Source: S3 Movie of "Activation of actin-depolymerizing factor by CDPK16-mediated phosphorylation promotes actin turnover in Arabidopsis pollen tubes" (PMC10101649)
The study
The authors work on Arabidopsis pollen and ask whether a calcium-dependent protein kinase, CDPK16, plays a part in regulating actin filaments through the actin-binding protein ADF7. They compare wild-type plants with plants lacking the kinase, using live imaging of pollen tubes alongside biochemistry with purified proteins.

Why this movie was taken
It is the wild-type reference for following individual actin filaments in the apical region of a growing pollen tube; a matching movie shows the cdpk16-1 mutant. No drug treatment is mentioned for this movie. Actin filaments are decorated with Lifeact-eGFP, shown in greyscale (brighter means more labelled actin). Single panel, spinning disk confocal with a 60x oil objective; z-series were collected with 0.7 µm steps, but the caption does not say whether frames are projections or single planes. 12 frames, one every 3 s; the printed clock runs from 447 to 480 s. Scale bar 5 µm.

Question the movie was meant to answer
How do individual actin filaments in the apical region of a growing wild-type pollen tube behave over time?

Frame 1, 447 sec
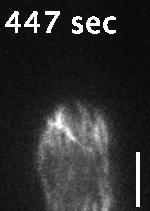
This is the growing end of an Arabidopsis pollen tube, a single cell that extends only at its tip as vesicles deliver membrane and wall material there. Actin filaments shape this traffic: in other work, formins at the apical plasma membrane nucleate filaments that elongate inward, while ADF/cofilins and other factors sever and disassemble them, so the array is constantly rebuilt. Calcium, highest at the tip, is a plausible regulator. The study asks whether the calcium-dependent kinase CDPK16 tunes this turnover through ADF7; this wild-type cell sets the normal pace.

At 447 s the apical dome holds a dense, uneven actin array, while Lifeact-eGFP is weaker in the interior further back, with actin persisting along the cortex. Actin is most concentrated at one shoulder of the dome, beside the membrane, and from there a filament structure about 4 µm long runs obliquely back across the cytoplasm. Its thick, bright part near the shoulder is probably a bundle, and its faint inner end perhaps one or a few filaments. On the opposite flank, filaments lie more nearly along the growth axis. The layout fits assembly from the apical membrane, but one frame cannot show which end grows or whether anything is being severed.

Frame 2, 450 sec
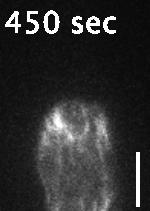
The apical array is remodelling within 3 s, and the clearest change is at the inner end of the oblique bundle. The faint extension that reached about 1.5-2 µm further into the cytoplasm is no longer visible, and the structure now stops at a bright end, while its base at the shoulder stays rich in actin. That is a loss of about 0.6 µm/s, against a mean shortening rate near 0.22 µm/s for apical filaments in other work (PMC4287052), and far beyond subunit loss from the pointed ends of pure actin. Severing or ADF-assisted disassembly, perhaps involving ADF7, is therefore probable. I see no break or released fragment, and a thin filament swinging out of focus would look the same, although the whole-tube movie of this cell, which shows filaments from more depths, also loses the faint line.

Across the dome, a curved filament is now more distinct, arching from near the apical membrane back toward the bundle's inner end. It could be newly elongated or a filament that bent or moved into view. The flank opposite the bright shoulder keeps its longitudinal actin. The tip advances about 0.2 µm, so this turnover outpaces cell extension.

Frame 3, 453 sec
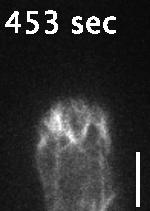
The apical array is being reorganised more than lost in this interval. The curved filament across the dome is now a straighter, brighter oblique strand, and its inner end comes close to the inner end of the shoulder bundle, so the two form a V that opens toward the tip. Straightening could come from myosin pulling or from attachment to neighbouring actin. The added brightness suggests that filaments are joining side by side, although a strand settling into focus would also brighten.

The shoulder bundle has not shortened further. Its inner end lies perhaps 0.2-0.3 µm deeper, a small shift that could be elongation, sliding or simple movement. The earlier loss of its faint extension therefore did not continue as steady shrinkage from that end, which fits an abrupt loss or a loss of focus.

Beneath the apical membrane, fine oblique filaments are easier to resolve, consistent with continuing assembly there, but their growth is not shown directly. No severing is visible.

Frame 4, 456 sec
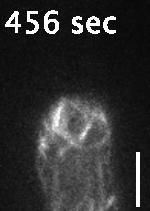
The two arms of the V now behave differently within the same dome. The inner part of the shoulder bundle has dimmed markedly but still reaches about as far into the cytoplasm, while the opposite strand has brightened at nearly unchanged length, about 1.5-2 µm. Fading along an arm that keeps its reach suggests that filaments left or were dismantled within the bundle, rather than subunits being lost only from its end. Severing could do this, but no gap or released piece is visible, and a tilt out of focus remains possible. The other strand is probably gaining filaments by bundling, or coming into sharper focus.

At the shoulder, the diffuse actin patch has resolved into a compact rod about 2 µm long, lying beside the apical membrane. Filaments there have probably aligned into a bundle, since de novo growth need not be invoked where so much actin already lay. On the opposite flank, the longitudinal actin has weakened, so remodelling extends beyond the V.

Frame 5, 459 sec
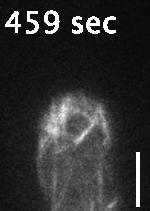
The inner arm of the shoulder bundle is being dismantled while the opposite strand persists, so neighbouring actin structures turn over independently within one dome. The shoulder arm of the V has almost vanished from the interior, leaving only faint traces, which extends the dimming seen at 456 s. The whole-tube movie of this cell, which shows filaments from more depths, loses the arm too, so a simple shift of focus is unlikely. Disassembly, probably by severing and depolymerisation with ADF7 a candidate, is the better reading, though no break is visible. The compact rod at the arm's base has changed only in part: its basal half has loosened into uneven patches beside the membrane, while its tip-side half is nearly as bright as before and lies about 0.4-0.5 µm nearer the tube's midline.

The surviving strand now spans about 2.4 µm, up from roughly 1.8 µm, and lies more across the cell, with its inner end about 0.5 µm further toward the former bundle. A gain of about 0.2 µm/s is close to the 0.25 µm/s reported for apical filaments (PMC4287052), but rotation into focus or sliding within a bundle could contribute. The filaments now ring a rounded, actin-poor patch of cytoplasm roughly 1.5 µm wide, perhaps packed with vesicles or occupied by an organelle. On the same flank as the strand, cortical actin forms a clearer longitudinal strand again, so its earlier weakening was temporary.

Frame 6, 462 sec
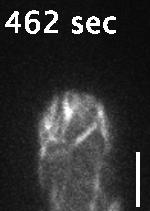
The shoulder's bright bundle is moving toward the tube's midline and tightening, so it is probably being reshaped rather than built anew. The tip-side half of the rod, still bright at 459 s, now lies about 0.5 µm further inward as a tapered rod about 1.5-2 µm long, running back from near the apical membrane roughly along the growth axis with a faint tail. The membrane-side patches it left behind remain as finer filaments, separated from it by actin-poor cytoplasm. Sideways movement of the bundle, perhaps pulled by myosin or by neighbouring filaments, together with lateral bundling would account for this; new assembly at the membrane or a neighbouring filament coming into focus could add to the brightness.

The surviving oblique strand has kept its length, about 2.5 µm, and its inner end has hardly moved, so its earlier lengthening did not continue. It has dimmed by about a tenth, and its outer end is less clearly joined to the flank actin, which may mean filament loss or detachment; no severing is visible. The longitudinal cortical strand on that flank has sharpened and brightened. The tip moves only about 0.1 µm in this interval but has advanced about 1 µm since 447 s, so the tube is growing steadily while the array remodels faster.

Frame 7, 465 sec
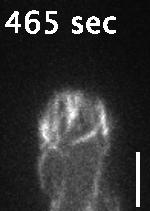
The strand crossing the dome is bending rather than shrinking. Its outer half has swung about 0.5-0.7 µm back from the tip while its inner end has hardly moved, so it lies more across the cell and curves up through a faint link to the flank actin. That continuity weakens my earlier suggestion of detachment. Myosin pulling, cytoplasmic flow or buckling under elongation could bend it; the link adds perhaps 0.5 µm, but refocusing or bundle sliding could account for that as well as growth.

The bright rod near the shoulder has opened into a Y, with two arms reaching toward the apical membrane and joining in a tail that runs inward. It has also dimmed and shifted slightly toward the tube's midline. Its bundle is probably splaying at the membrane end, and the arrangement fits filaments that start at separate membrane sites and zip together deeper in, although assembly itself is not shown. Cortical actin has strengthened on both flanks, so actin is being redistributed without obvious overall loss.

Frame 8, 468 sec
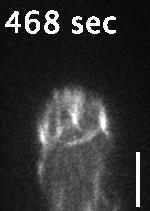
Actin is condensing into short, bright bundles at several sites at once, while the strand crossing the dome spreads its actin along a longer curve. The Y near the apical membrane has lost its distinct arms: its junction is now a compact rod, about 0.4 µm deeper, beneath diffuse actin. Its tail has switched sides and runs as a thin filament toward the crossing strand. The old tail may have pivoted, or it may have been dismantled as another filament appeared; 3 s sampling cannot separate these.

The crossing strand's inner end lies about 0.5 µm further across the cell, a plausible elongation rate (about 0.17 µm/s), but its dimmer, broader outer half also fits filaments sliding apart within the bundle. It still joins the flank actin, which has itself compacted into a rod about 1.5 µm long, probably by lateral bundling. The opposite flank has also tightened, and a short new bundle lies just inside it. Focus shifts could contribute, and no severing is visible.

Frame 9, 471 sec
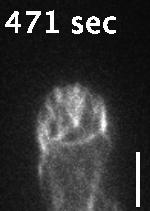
The apical filaments are linking into an arch that spans the dome. The crossing strand has thinned and dimmed, yet its inner end now nearly meets the short bundle inside the far flank, which has tilted across the cell and connects to that flank's cortical actin. Extension of the strand by roughly 0.5 µm could contribute, but the bundle's reorientation closes much of the gap, so joining of existing filaments is more likely than growth alone. The strand's total Lifeact signal has fallen by about a fifth since 468 s and about 40% since 459 s, and it dims as well in the whole-tube movie of this cell, so gradual filament loss is more likely than tighter packing alone.

The compact rod has reopened into a V, its two arms reaching toward the apical membrane and its apex about 0.3-0.4 µm deeper. It also lies slightly nearer the midline, continuing the inward movement of this bundle, about 1.8 µm since 456 s. The return of this arrangement supports filaments from separate membrane sites zippering together, though refocusing could reveal the arms too. The far flank's tight bundle has loosened into a mesh, while the rod on the near flank has lengthened to about 2 µm. The tip has advanced another 0.2-0.3 µm, in line with its steady growth in earlier intervals.

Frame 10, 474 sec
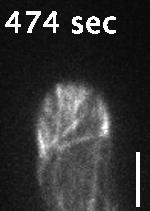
The apical filaments are being redirected toward the far flank, where two oblique strands now converge. The V has lost its compact apex: its arm nearer the bright near-flank rod persists, and an oblique strand about 2.5 µm long now runs from near the old apex through the site of the short bundle toward the flank cortex. The apex and the short bundle were both present at 471 s, with roughly 1 µm of dimmer cytoplasm between them. Closing that gap in 3 s needs about 0.3 µm/s, near the reported elongation rate of 0.25 µm/s (PMC4287052), so growth could contribute, but zippering or pivoting of the existing filaments explains it as well.

The crossing strand looks straighter, its far end lying about 0.5 µm deeper, and it has stopped dimming for now. Tension, perhaps from myosin or cross-linking to cortical actin, could straighten it. In the whole-tube movie of this cell, however, it still curves toward the tip near the flank, so the straightening may belong only to the part in focus. The far flank's mesh has tightened again into a bright bundle about 2 µm long, so its loosening was brief. The tip has advanced about 0.2 µm more, and its actin has broadened across the dome, which fits continuing apical assembly during growth. No severing is visible.

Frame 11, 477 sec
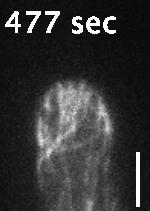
The two strands that converged on the far flank now differ in this focal view. The oblique strand has consolidated into a bright bundle about 4 µm long, reaching from the apical filament mass to the far-flank cortex. Gaining some 1.5-2 µm in 3 s is fast for elongation alone, and pieces of its path were already present, so end-to-side joining and zippering of existing filaments are more likely.

The crossing strand has faded to a faint trace. This is the end of a gradual change: its contrast was highest around 456-459 s and had already more than halved by 471 s, which probably reflects slow filament loss. The last step need not be disassembly. At this moment the whole-tube movie of the same cell, which shows filaments from more depths, has a bright strand running inward from the near flank over the strand's outer half, while its inner part toward the far flank is missing. Part of the strand has therefore probably left the focal plane or joined a neighbouring bundle, and only its inner part may have been dismantled. ADF7-assisted severing remains possible there, but no breaks are visible.

The near-flank rod has dimmed, and its bright part now extends further toward the tip. Fine filaments beneath the apical membrane are denser, and the tip has moved forward about 0.1 µm.

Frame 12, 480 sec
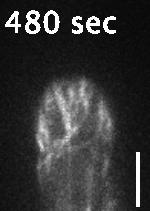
The apical actin mass is resolving into separate bundles that run back from the tip membrane, while the oblique bundle they feed loses continuity. The diffuse apical mesh of 477 s is now three strands with actin-poor gaps between them. The longest, about 3.5-4 µm, meets the inner end of the oblique bundle. It was not built in these 3 s: the whole-tube movie of this cell shows a strand close to its path from about 471 s, so it has probably moved into focus here while neighbouring filaments bundled or left.

The oblique bundle has dimmed toward the far flank, where it has frayed and now shows a faint discontinuity. The whole-tube movie is dim at the same place, which makes tilt out of focus less likely. This is the closest sign of severing so far, but unbundling or pivoting of its flank end would look similar. The near-flank rod has splayed and dimmed, while the far-flank bundle remains bright.

Over 33 s, this wild-type apex repeatedly bundled, redirected and dismantled actin while the tip grew about 2.3 µm, roughly 0.07 µm/s; the movie alone cannot assign that turnover to ADF7 or CDPK16.

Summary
A pollen tube extends at its tip, where actin filaments guide vesicle traffic. In other work, formins at the apical membrane nucleate filaments, and ADFs and calcium-responsive factors sever and disassemble them (PMC7744591). Here Lifeact-eGFP shows an apical array rebuilt within seconds. At 447 s an oblique bundle runs back from one shoulder; it lost its faint inner extension by 450 s, and its inner arm had nearly vanished by 459 s. Its bright base persisted as a rod that moved about 1.8 µm toward the midline from 456 to 471 s, opening into a Y (465 s) and a V (471 s) toward the membrane. An opposing strand lengthened to about 2.4 µm by 459 s, bent across the dome by 465 s, joined an arch at 471 s and dimmed gradually until it was faint at 477 s. Separate strands then fed an oblique bundle on the original shoulder's side (480 s).

Meanwhile the tip grew about 2.3 µm in 33 s, roughly 0.07 µm/s. The whole-tube movie S1, apparently the same cell at the same times, shows a stationary shank, so this is growth and not stage drift. Remodelling was still much faster than this advance.

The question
Wild-type apical structures change constantly: they appear, bend, join, brighten and fade. Some forms last 3 to 6 s, while the rod and the crossing strand can be followed for about 15 to 25 s, near the 20 s lifetime reported for apical filaments (PMC4287052). The movie answers the question partly. It clearly shows rapid turnover and rearrangement. Elongation is only suggested, at about 0.17–0.2 µm/s (459 and 468 s), close to the reported 0.25 µm/s (PMC4287052), because sliding or refocusing could mimic it. Severing is not resolved; the discontinuity at 480 s is the nearest candidate.

This movie appears to show one focal plane, since S1 contains filaments missing here. That comparison supports real loss of the shoulder arm (453–459 s), but suggests that part of the crossing strand left focus at 477 s and that the long strand of 480 s already existed. Structures 3–4 µm long are probably bundles, as reported apical filaments reach about 2.5 µm (PMC4287052). In the matching cdpk16-1 movie the filament pattern stays recognisable for longer: its similarity after 9 s, relative to the tip, is about 0.2, against about 0 here. This fits slower turnover without the kinase, but one cell of each kind cannot establish it or show what ADF7 contributes.

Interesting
1. The inner limit of the apical array stayed roughly in place while the tip grew (447 to 477 s), so the array became longer and its total Lifeact signal rose. Assembly at the tip may temporarily outrun disassembly behind it. Confidence is moderate for the pattern and low for the cause; longer volume recordings would show whether the inner limit later catches up.

2. The bright bundle opened into two arms toward the membrane (465 and 471 s), and strands converged again at 480 s. Filaments from separate membrane sites may zipper together through a cross-linker such as fimbrin; FIM5 organises apical actin in these tubes (PMC4892729). Confidence is moderate in the pattern and low in the mechanism; faster imaging in formin and fimbrin mutants could test it.

3. The same bundle moved from the shoulder toward the midline at about 0.12 µm/s (456–471 s), whereas other work describes filaments moving from the apex to the flank, presumably with the membrane (PMC4287052). Pulling by myosin or linked filaments could move it against that flow, or successive filaments could light up side by side. Confidence is moderate in the movement and low in the cause; faster volumes in myosin mutants, with bleached marks on the bundle, would test it.

